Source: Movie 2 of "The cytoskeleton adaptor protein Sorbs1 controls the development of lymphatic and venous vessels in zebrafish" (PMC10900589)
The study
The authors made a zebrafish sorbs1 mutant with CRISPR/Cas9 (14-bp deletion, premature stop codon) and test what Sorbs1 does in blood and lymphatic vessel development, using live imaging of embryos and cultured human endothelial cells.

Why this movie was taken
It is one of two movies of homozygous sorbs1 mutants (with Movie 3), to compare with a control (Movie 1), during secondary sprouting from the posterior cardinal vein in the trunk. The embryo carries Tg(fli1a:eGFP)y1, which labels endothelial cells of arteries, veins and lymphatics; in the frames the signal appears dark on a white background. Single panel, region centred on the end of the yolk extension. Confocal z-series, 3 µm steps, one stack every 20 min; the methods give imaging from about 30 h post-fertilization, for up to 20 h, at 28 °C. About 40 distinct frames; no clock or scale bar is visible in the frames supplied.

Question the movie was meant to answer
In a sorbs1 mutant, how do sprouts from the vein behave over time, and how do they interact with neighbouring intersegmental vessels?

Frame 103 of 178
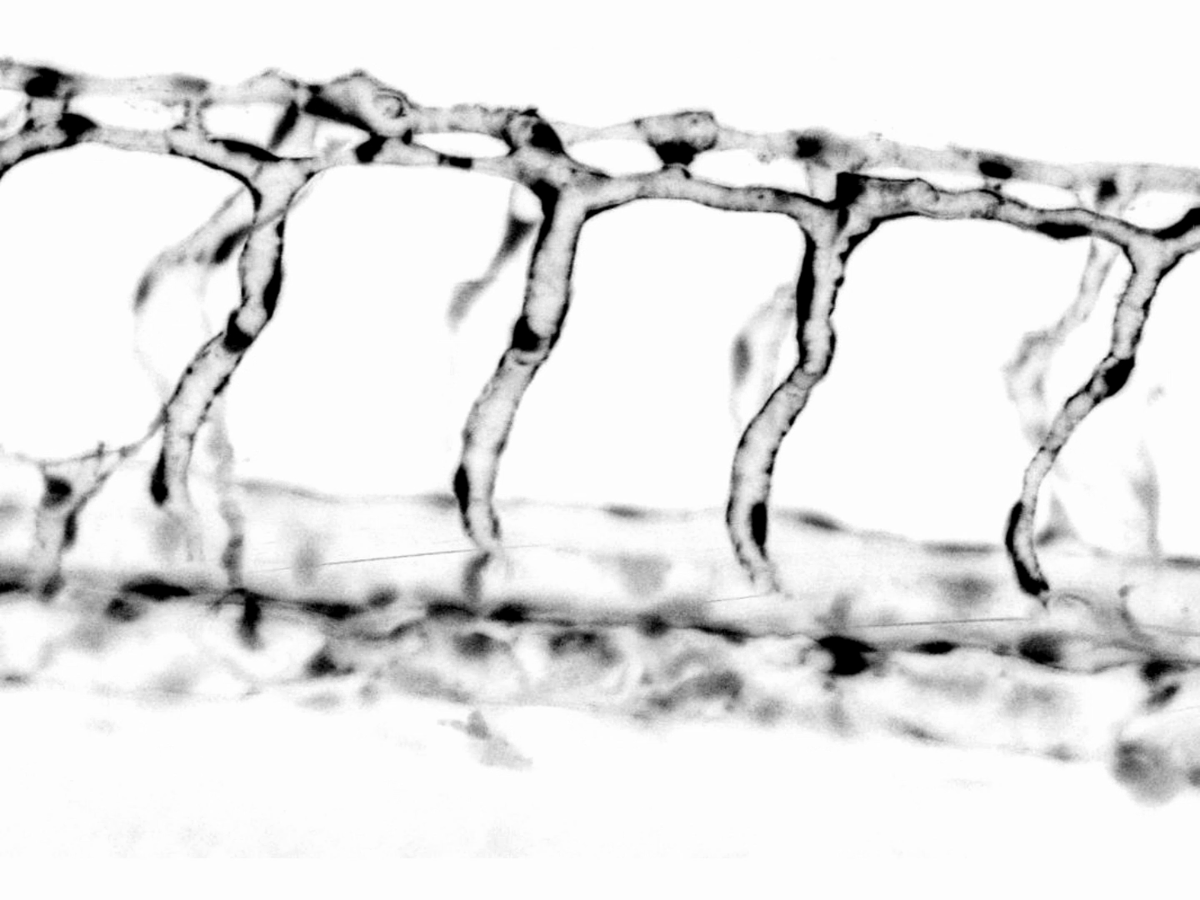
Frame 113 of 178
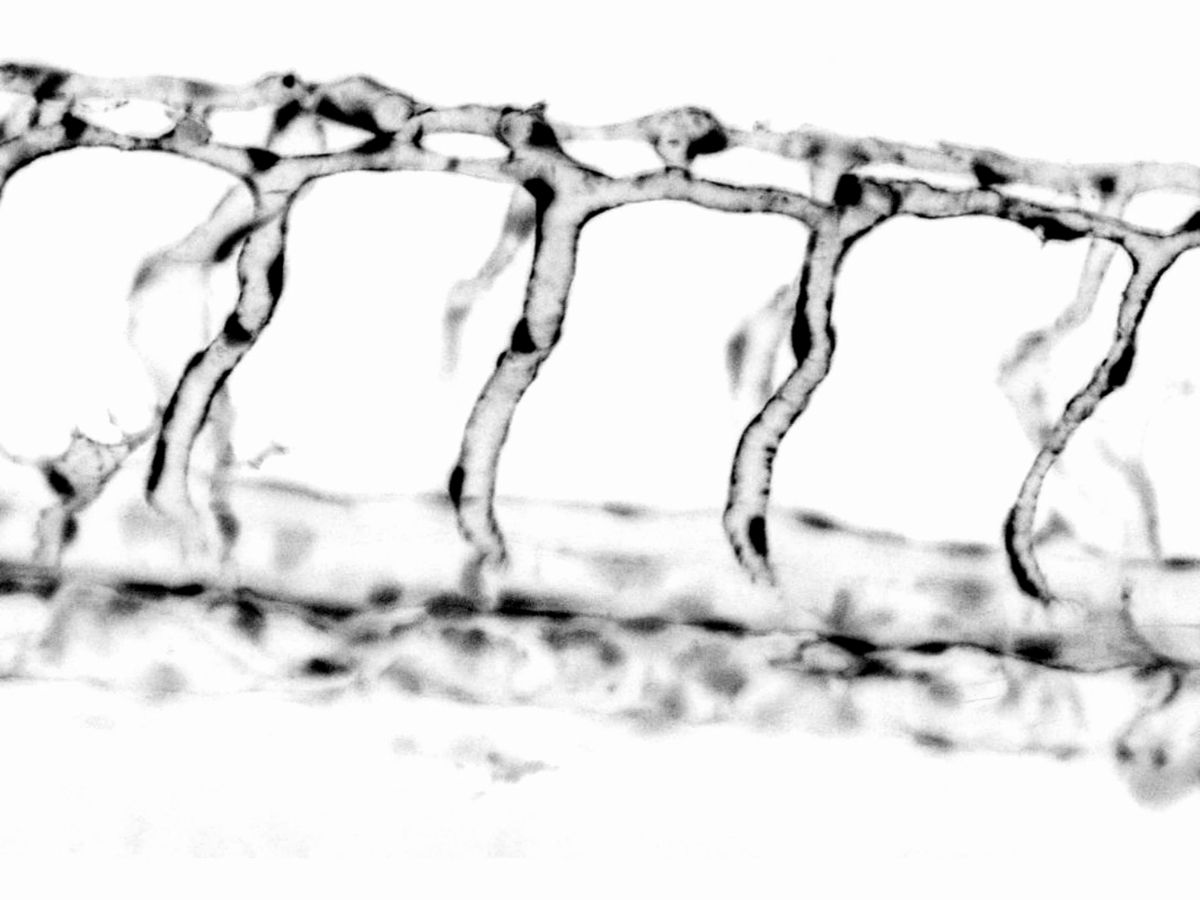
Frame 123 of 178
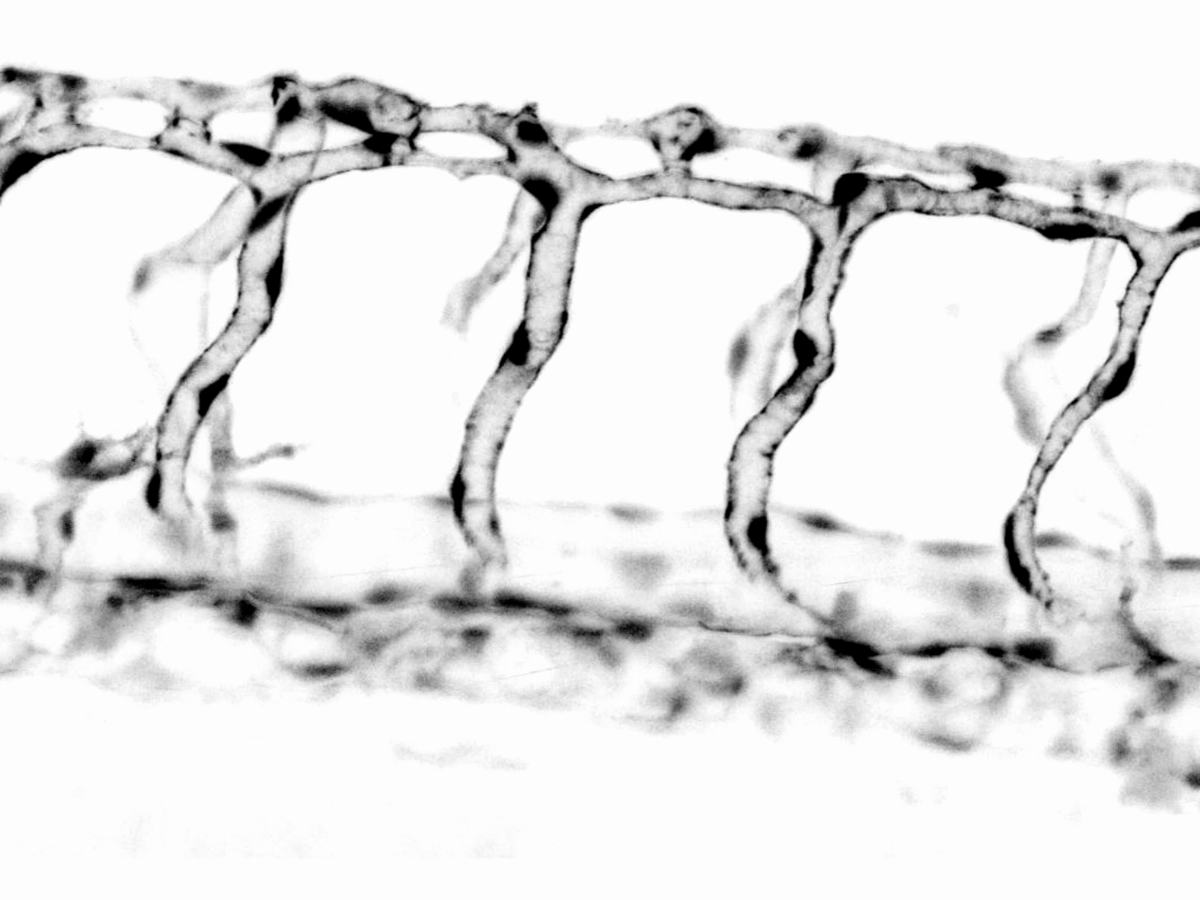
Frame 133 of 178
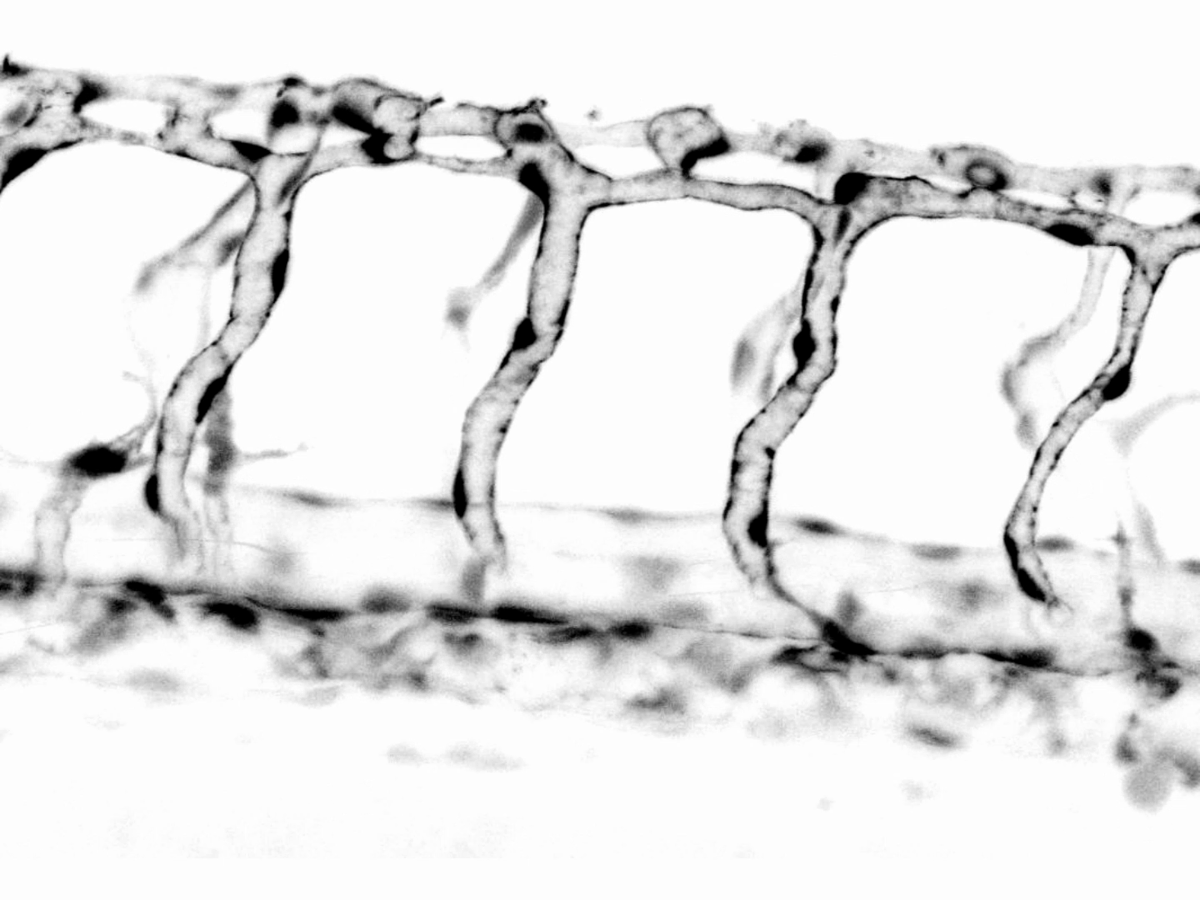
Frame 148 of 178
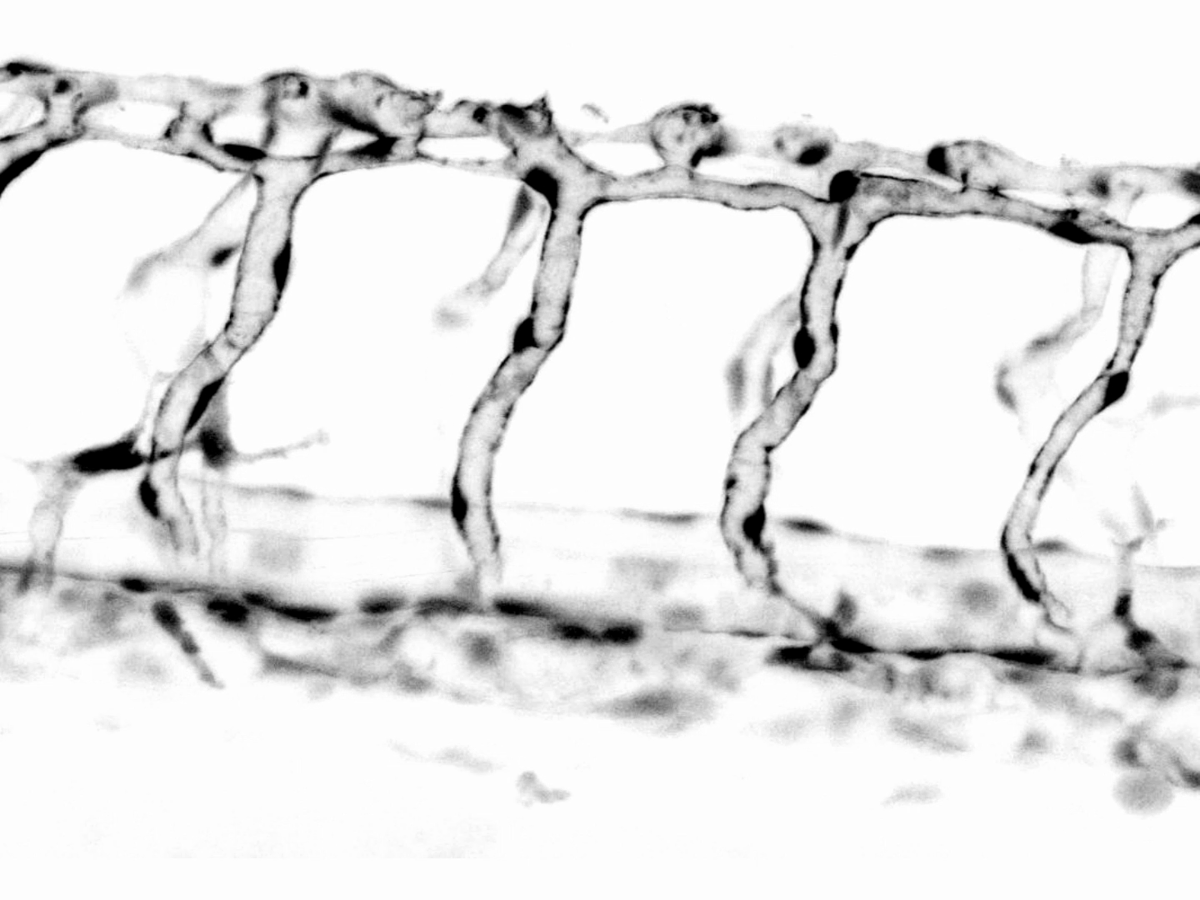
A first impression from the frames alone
The sprout most committed to an ISV disappears within one imaging step. Seen: the sprout kept contact for hours, moved dense cell mass onto the artery (frames 138-158), then was gone at frame 163. Specks and a stump remained, and it did not return by frame 173. Established: normal venous sprouts either fuse with an ISV or detach and move on as intact cells. Inference: anoikis-like death or fragmentation after a contact that never opened, which would be notable for an adhesion adaptor mutant. Against this, the imaged area's edge also moves in at frame 163 and the first sprout's body dims, so a local change in depth or imaged volume could contribute.

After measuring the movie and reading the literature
A vein sprout touching an artery suddenly vanishes
In one zebrafish lacking Sorbs1, one of four followed sprouts from the main vein pressed against a neighbouring artery for hours, then its dense body disappeared between two pictures about 20 minutes apart; the paper shows this sprout before and after and calls such sprouts destabilized, and whether the cell died cannot be told.

The tests that would decide this - raw z-slices, a death marker and matched siblings - are not available. What follows concerns one event: 1 of the 4 sprouts the paper marks in one mutant embryo.

In normal zebrafish, cells leaving the posterior cardinal vein touch an intersegmental vessel (ISV), then stay, or let go and become lymphatic precursors (PMC6737902). This mutant sprout touched its ISV twice. It made contact around frames 62-67, released by 72-77 and reshaped. It touched again from frames 97-103, and a dense body lay against the vessel in frames 123-158, also bridged across it to the neighbouring venous sprout. One imaging step later the body was gone: window mean 163 to 5, largest bright patch 2,880 to 242 px. A stump, thread and specks remained through frame 173. A detector ranked this first at 1,887 px, against 388 px elsewhere in the movie and at most 316 px in the control; Movie 3 gave 691 px, but low in the ventral region. A sprout erased by computer was found at 1,446 px, so the detector works. Neither other movie repeats the event, but both have few sprouts.

Several measurements go against true loss. At the same step the field edge moved inward, lower ISV1 lost sharpness (third-largest drop of 34 steps), and the neighbouring sprout, bridge, upper ISV1 region and stump dimmed. Others go against a depth change: ISV1 just above and the other near ISVs kept their sharpness, and the lower ISV1 cell, far-side vessel and deep aortic nucleus kept their signal. The edge does not reach the body. The signal does not reappear nearby, against intact retraction, although the earlier release shows that this sprout could let go. I put abrupt disintegration at about 50%, fast detachment or exit 22%, depth clipping 20%, light damage or immune removal 8%. Anoikis and a role for Sorbs1 are inference.

Figure 3A prints this sprout before and after the loss (arrow 1, 43.00 and 45.40 hpf), and the text calls it 'destabilized'. Figures S3, S5A and 2 do not show or plot the sudden loss. The nearest other paper, on grb2b, reports sprouts that reach an artery, fail to hold and retract. Only the one-step timing and debris are unreported; the manner of loss is unproven.

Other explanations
1) Local depth or tilt change took the body out of the projected stack; about 20%. For: simultaneous edge shift, blur of lower ISV1, dimming of first sprout, bridge, upper ISV1 region and stump. Against: sharpness just above (0.97) and in ISV2-4 unchanged; lower ISV1 cell, far-side ISV and deep nucleus keep signal. Deep-side clipping is unlikely; shallow-side clipping would need the body nearer the objective than ISV1, which a projection cannot show.
2) Very fast detachment and retraction, or exit from the field, as an intact cell; about 22%. For: the same sprout released ISV1 and reshaped between frames 67 and 87; stalk thinning; a thread like a retraction fibre; letting go is normal biology (PMC6737902). Against: no matching mass in the stump or nearby; a leftward exit needs over 100 px within 20 min.
3) Light damage, or removal by an immune cell; about 8%. Untestable in one channel and one embryo; neighbouring vessels persist.
4) Image-plane cropping, splice or repeated frame: rejected (edge geometry; landmarks match with block shifts mostly below 3 px).

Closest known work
PMC10900589 (source; opened): same sprout, same loss at two time points, called destabilized. Left as new: only that the loss took one imaging step and left specks.
PMC8205915 (Grb2b; opened), nearest outside paper: mutant PCV sprouts extend to an aISV, fail to form a stable connection and retract; outcomes quantified. Differs: retraction to the vein, no sudden loss of a dense body in the passages read.
PMC6516831 (Yap1; opened): MZyap1 sprouts thicken, retract, or connect to sprouts of adjacent segments. Differs: no fragmentation in the passages read.
PMC6737902 (Geudens; opened): transient three-way connections are normal (at least 77.5% of future aISVs); the sprout disconnects and forms lymphatic precursors; cell death is mentioned only at the primary ISV base.
PMC7904002 (Vash1; opened): three-way connections take longer to resolve; no such loss in the passages read.
PMC6045644 (HHEX; opened): no match for the terms searched.

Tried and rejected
Image-plane cropping; splice or global drift; global focus loss (ISV2-4); tilt of the whole first ISV (upper part unchanged); deep-side clipping; body displaced nearby. Detector run on all three movies with a computed positive control (1,446 px found). A looser detector gave ordinary losses at ISVs in the control up to 869 px, so dimming of ISV cells alone is not special. Four searches for death, fragmentation or retraction of sprouts gave no direct match. Not run because impossible here: z-slice inspection, death marker, sibling rate.

